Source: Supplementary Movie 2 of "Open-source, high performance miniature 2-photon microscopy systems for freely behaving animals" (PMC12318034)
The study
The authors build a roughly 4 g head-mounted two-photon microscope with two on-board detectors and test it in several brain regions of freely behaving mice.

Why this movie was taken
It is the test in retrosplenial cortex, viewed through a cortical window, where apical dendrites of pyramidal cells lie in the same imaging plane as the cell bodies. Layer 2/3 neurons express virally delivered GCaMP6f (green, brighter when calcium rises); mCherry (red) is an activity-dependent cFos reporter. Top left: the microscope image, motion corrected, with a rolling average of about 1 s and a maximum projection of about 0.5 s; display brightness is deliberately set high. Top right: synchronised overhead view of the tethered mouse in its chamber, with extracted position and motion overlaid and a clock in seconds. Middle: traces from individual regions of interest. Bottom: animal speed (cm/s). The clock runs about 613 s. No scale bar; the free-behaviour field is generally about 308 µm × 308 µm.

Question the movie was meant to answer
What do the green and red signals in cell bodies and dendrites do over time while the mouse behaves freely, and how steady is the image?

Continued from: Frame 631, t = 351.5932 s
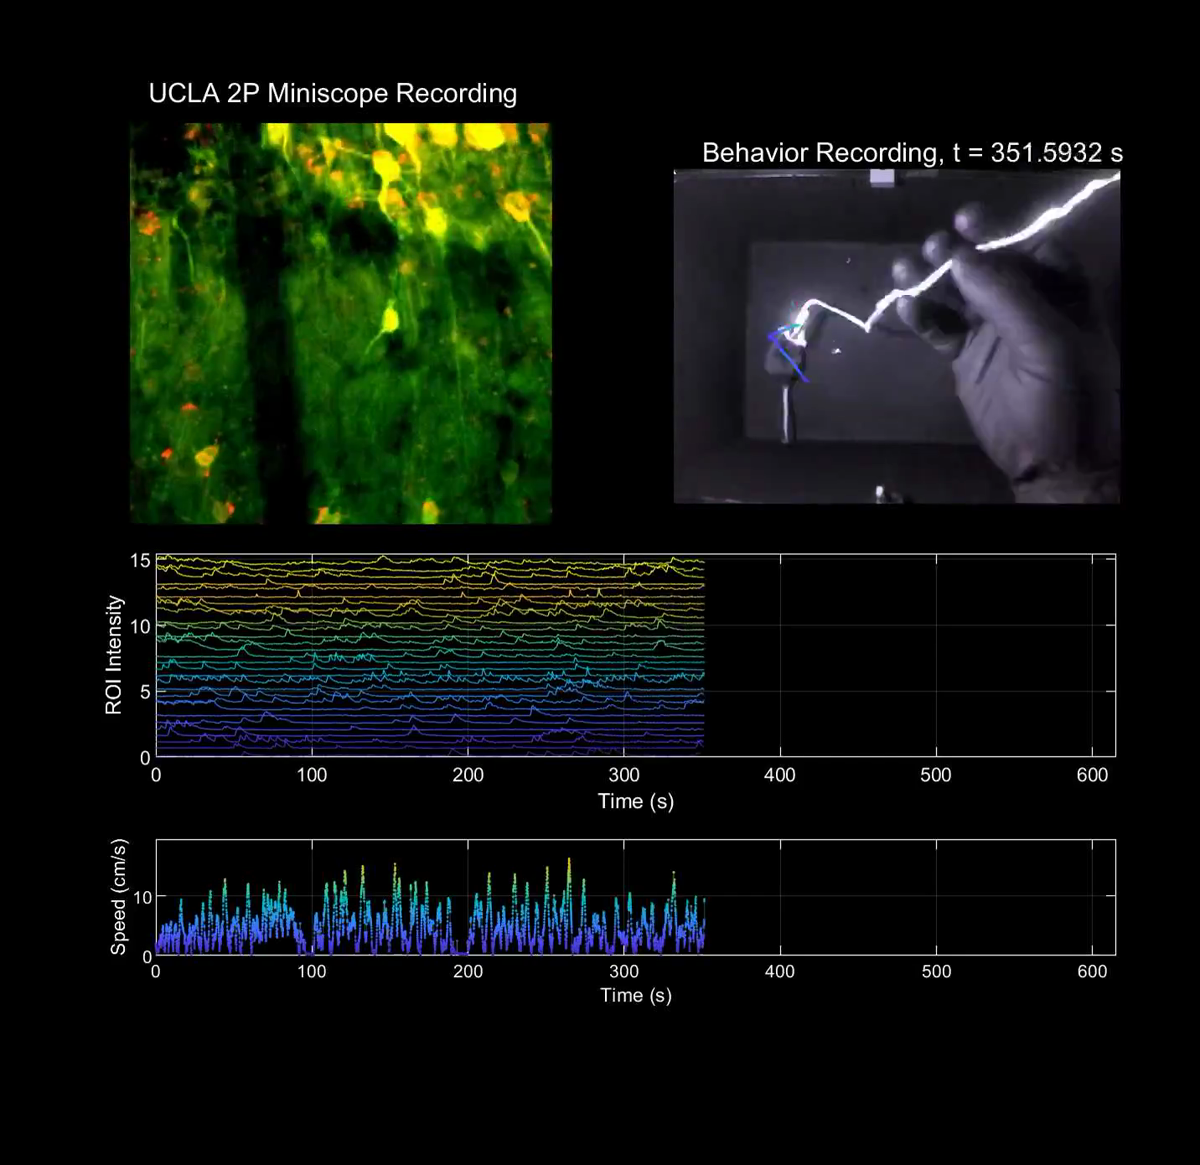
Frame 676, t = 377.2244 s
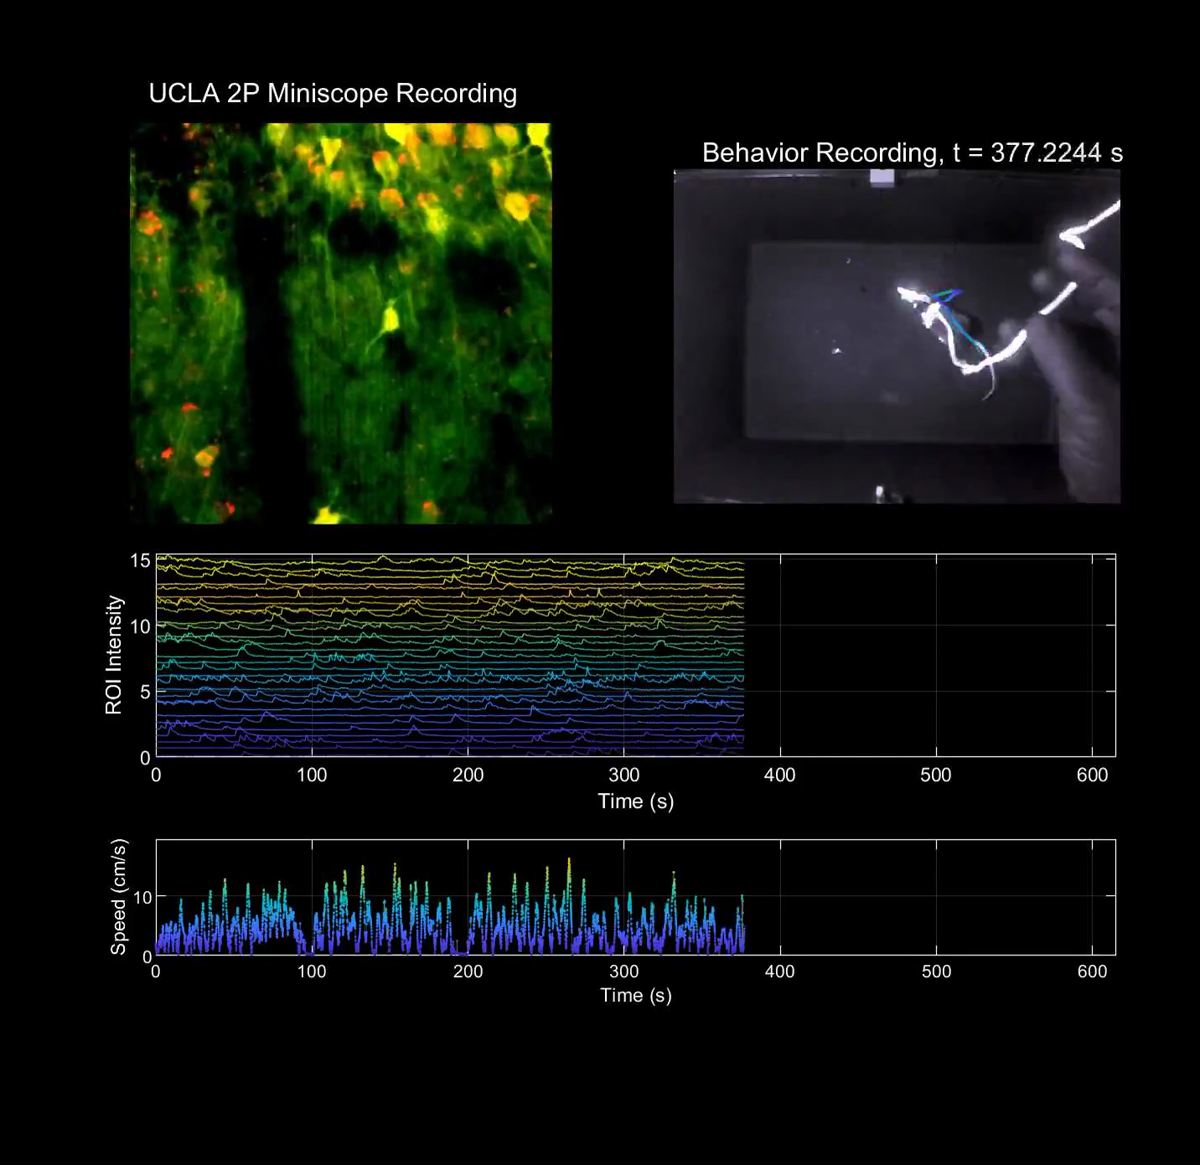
The active pair persists and then loosens, and activity moves to other cells as the mouse crosses the chamber, lingers in a corner and turns back. The soma above the star-shaped cell stays saturated with GCaMP6f until about 366 s, which over some 15 s suggests repeated firing, then falls. The soma at the layer's lower edge stays fairly bright, and at about 359 s a long dendrite descending from that part of the layer fills, again fitting spikes that invade the apical tree. It is visible to about 364 s, then fades, well before the somata do. The star-shaped cell brightens only modestly and by 377 s is again mainly mCherry.

The mCherry cell beyond the vessel takes a turn, with strong GCaMP6f signal at about 362-369 s while the mouse moves slowly in the corner, and is losing it by 373 s. The large field-edge soma on the other side is bright with its descending dendrites at 364-373 s. Some earlier active periods also included pauses or corners, so place or slow movement might contribute, but the passes are too few to tell.

As the mouse runs back at about 10 cm/s, another soma in the crowded layer near the field edge is bright. The round soma remains prominent, and the mCherry somata stay registered.

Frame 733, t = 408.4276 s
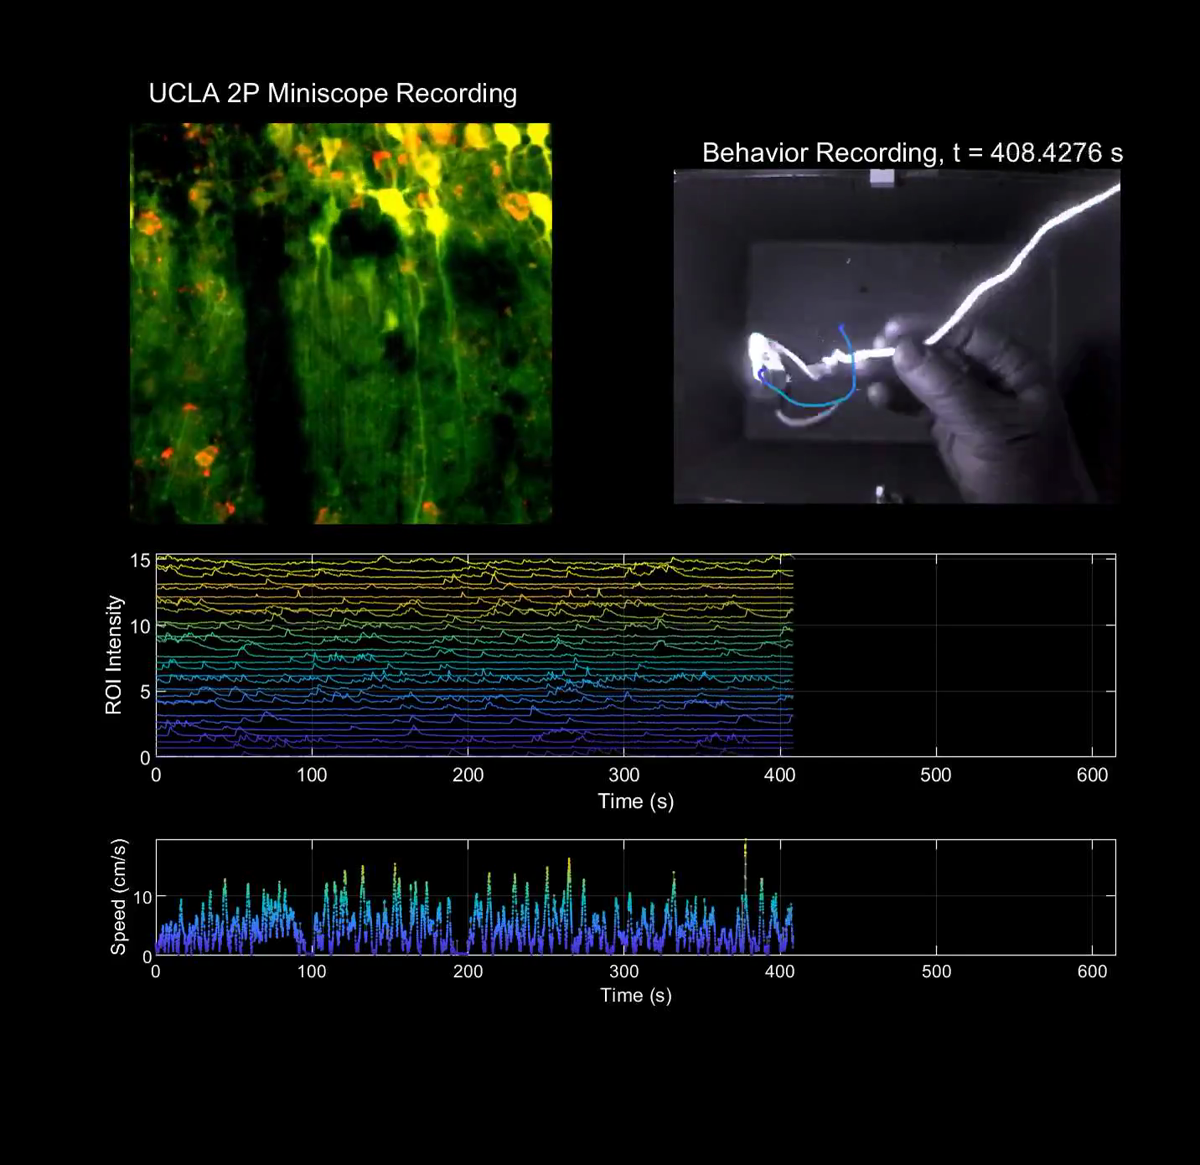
The star-shaped cell starts another episode, this time with different partners. Mainly mCherry at 377 s, it is strongly GCaMP6f-bright by 387 s and in every later sample. The soma at the layer's lower edge is bright with it, and by 408 s long dendrites stand out across the neuropil, again fitting spikes that invade the apical trees. The cell below the layer, its partner at 261 s, stays dim, so this is not one fixed ensemble switching on and off. Shared input may recruit overlapping subsets, but chance overlap of cells that are often active cannot be excluded. mCherry cells right beside them do not flare.

A cell nearer the vessel joins gradually from about 385 s; its soma and thick descending dendrite peak around 403 s and have weakened by 408 s. It also rose during the star-shaped cell's episode at 330-333 s. Meanwhile the round soma fades after about 393 s, and the soma near the field edge dims by about 390 s, then flares again from about 405 s.

The star-shaped cell stays active through a corner, a wall and slow turns, so a single place or heading is unlikely to drive it. It is not locked to the dash at about 378 s either, the fastest so far at roughly 19 cm/s, which it follows by several seconds. The mCherry somata are still registered afterwards.

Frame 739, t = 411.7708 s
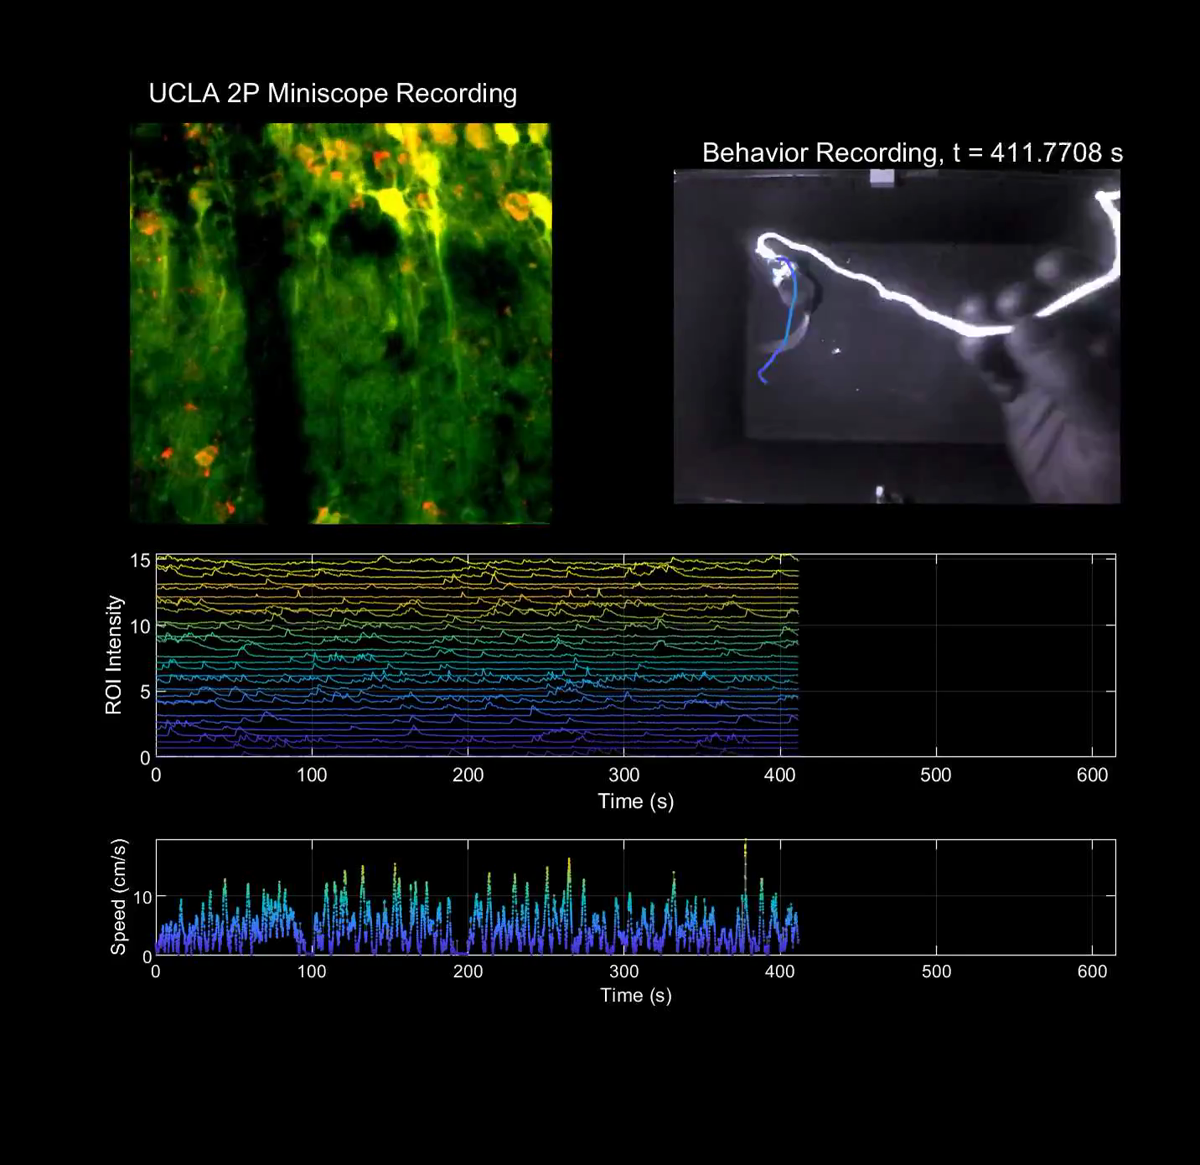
The shared episode starts to come apart dendrite by dendrite while its main cells stay active. As the mouse moves slowly along the end wall into the corner and begins to turn, the longest dendrite crossing the neuropil dims at about 409.5 s and is barely visible by 411 s. The dendrites of the cell nearer the vessel fade too, as expected when spike-driven calcium entry stops and pumps clear the ion.

The star-shaped cell and the soma at the layer's lower edge remain strongly GCaMP6f-bright, and a shorter dendrite still descends from the latter. The lost dendrite may belong to a cell that has fallen quiet. Alternatively, a thin dendrite can clear calcium faster than its soma: where both can be followed here, dendrites halve in about 3 s and somata in 5-10 s. Display saturation could also hide a partial somatic decline.

Beyond the vessel, a soma and nearby processes brighten by 411.8 s, probably a new recruitment, though it has been sampled only once. The mCherry somata stay registered, so a large focus shift is unlikely.

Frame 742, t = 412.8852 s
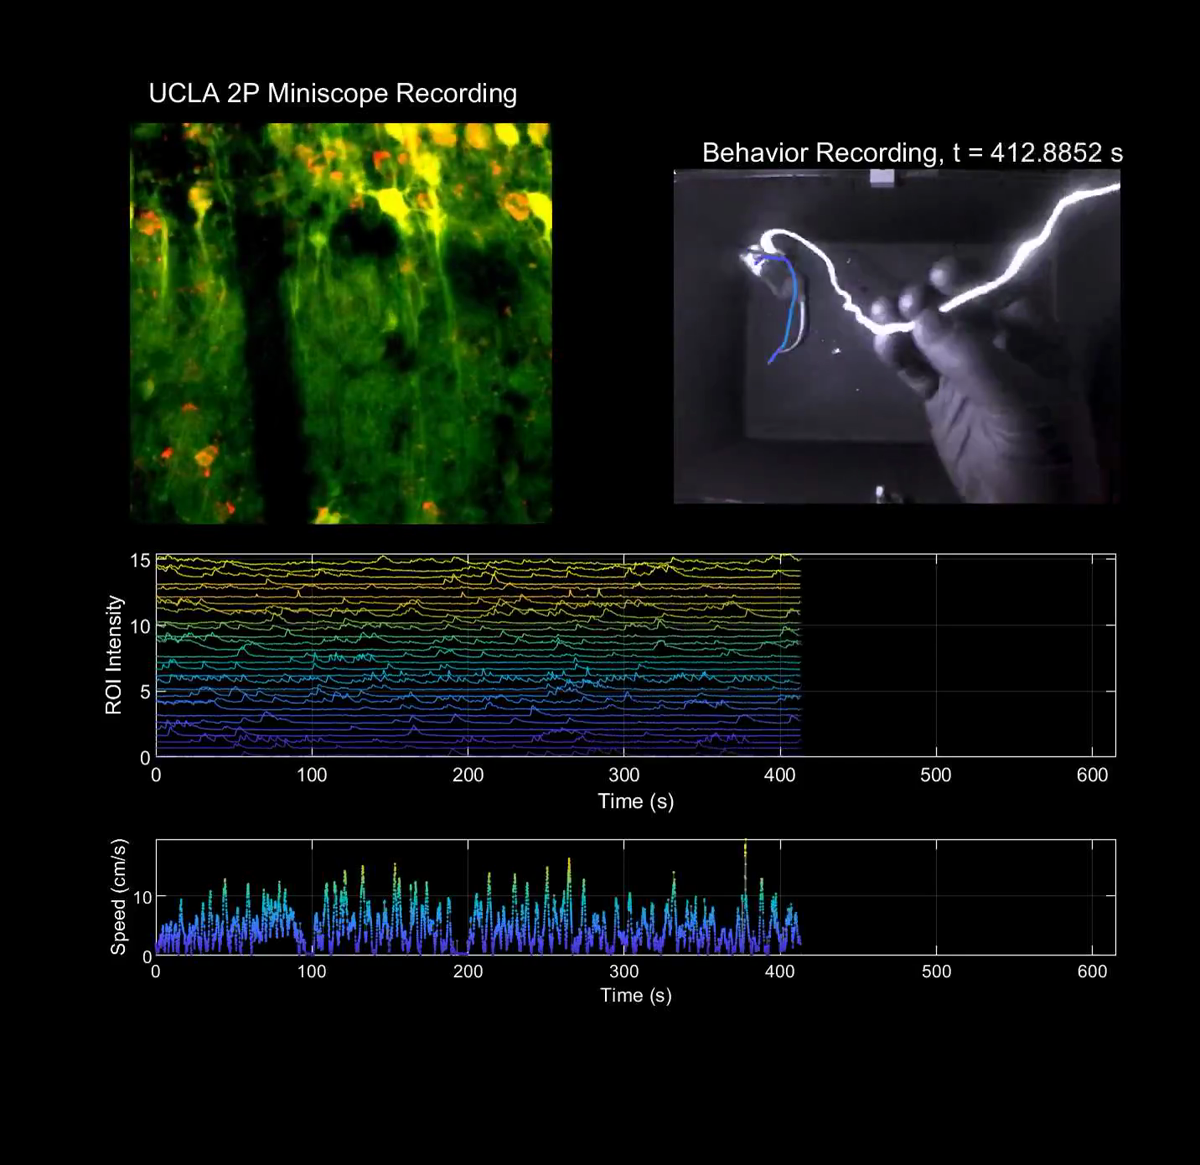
The new recruitment across the vessel is real: in this second sample the soma there is brighter with GCaMP6f, and its proximal dendrite has filled along with it. A rise over about a second, through averaging of similar length, fits a burst of spikes that also invades the dendrite. Somatic and dendritic onset cannot be ordered at this resolution.

A separate process nearer the field edge brightens too, while the mCherry cell right beside it stays mainly mCherry. That makes it less likely that this process belongs to that cell; it probably comes from a neighbour or from a soma outside the plane.

The star-shaped cell and the soma at the layer's lower edge remain bright with a descending dendrite, so the core of their episode persists as the new cell joins. The mouse is moving slowly and turning its head into the corner. Head turning or place could drive the newcomer, but one pass cannot show it. The mCherry somata hold position, arguing against refocusing.

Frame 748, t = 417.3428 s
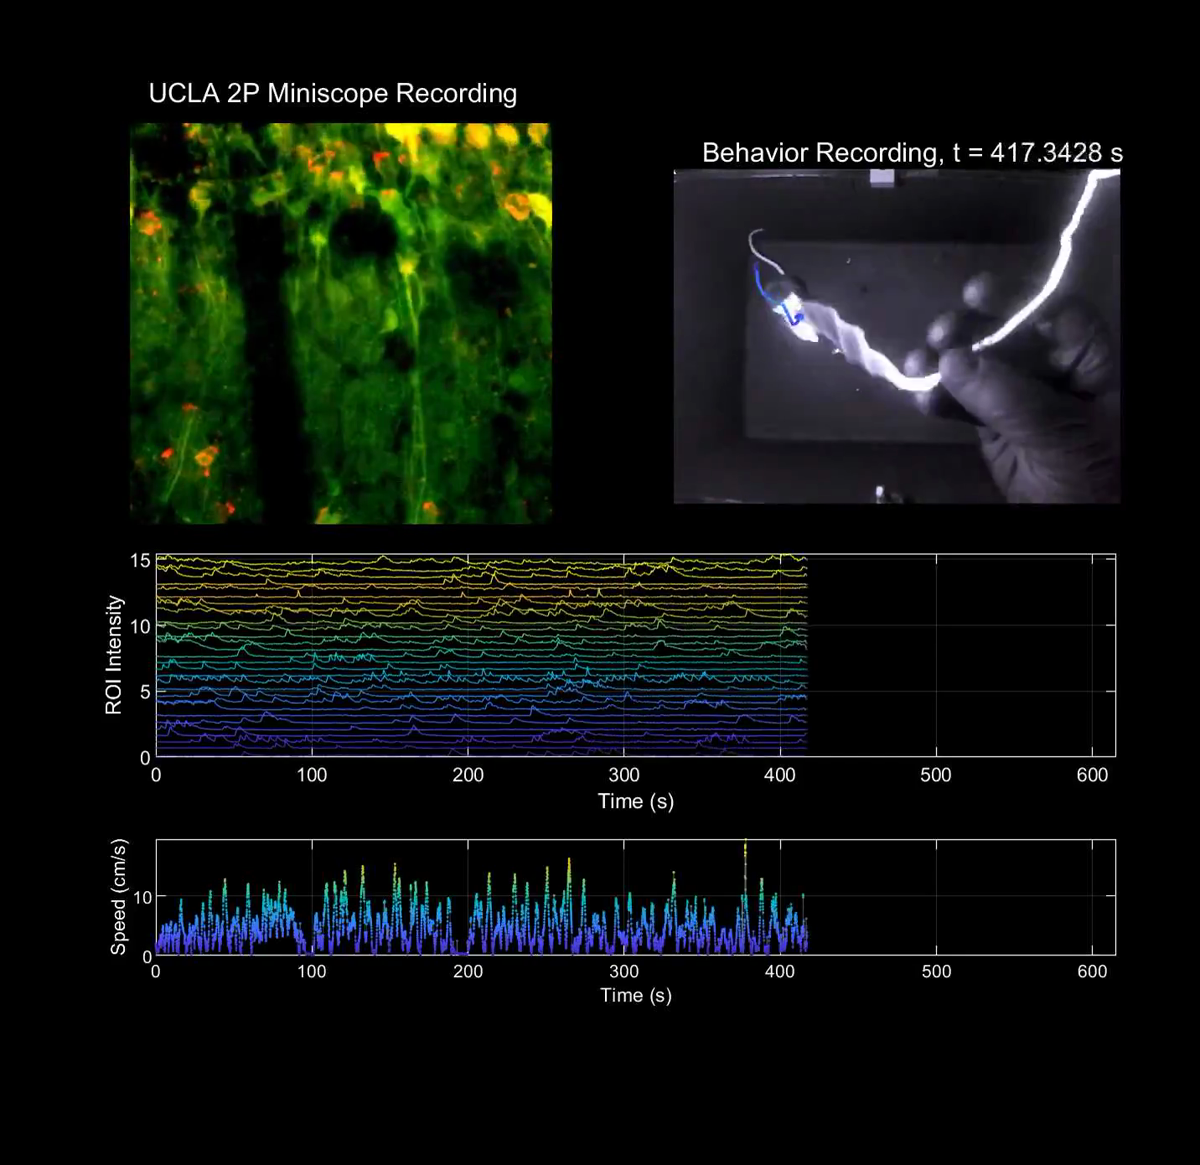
A different pyramidal cell takes over within a few seconds. As the mouse turns out of the corner and moves back along the end wall, the soma just above the round cell and its long descending dendrite brighten from about 415 s. By 416 s both stand out clearly, again fitting spikes that invade the apical tree. This is the cell that fired near 52, 163, 250 and 315 s.

The star-shaped cell and the soma at the layer's lower edge darken abruptly between 416 and 417 s, but this is not evidence that they stopped firing together. An mCherry cell lying between them almost vanishes in the same second, and the mCherry signal of the pair falls by half or more. A slow fluorescent reporter cannot fade that fast, so something optical, such as local tissue movement out of the plane or a passing absorber, is hiding this patch. Their calcium is unreadable for the moment.

Across the vessel, the newcomer is fading. A thin process now lights up between stable mCherry cells, the same one seen at 307-309 s; the large soma whose dendrite runs beside it stays dim, so its parent is probably another cell, perhaps out of plane. These changes lie outside the darkened patch and are probably neural, while the turn remains only a possible trigger.

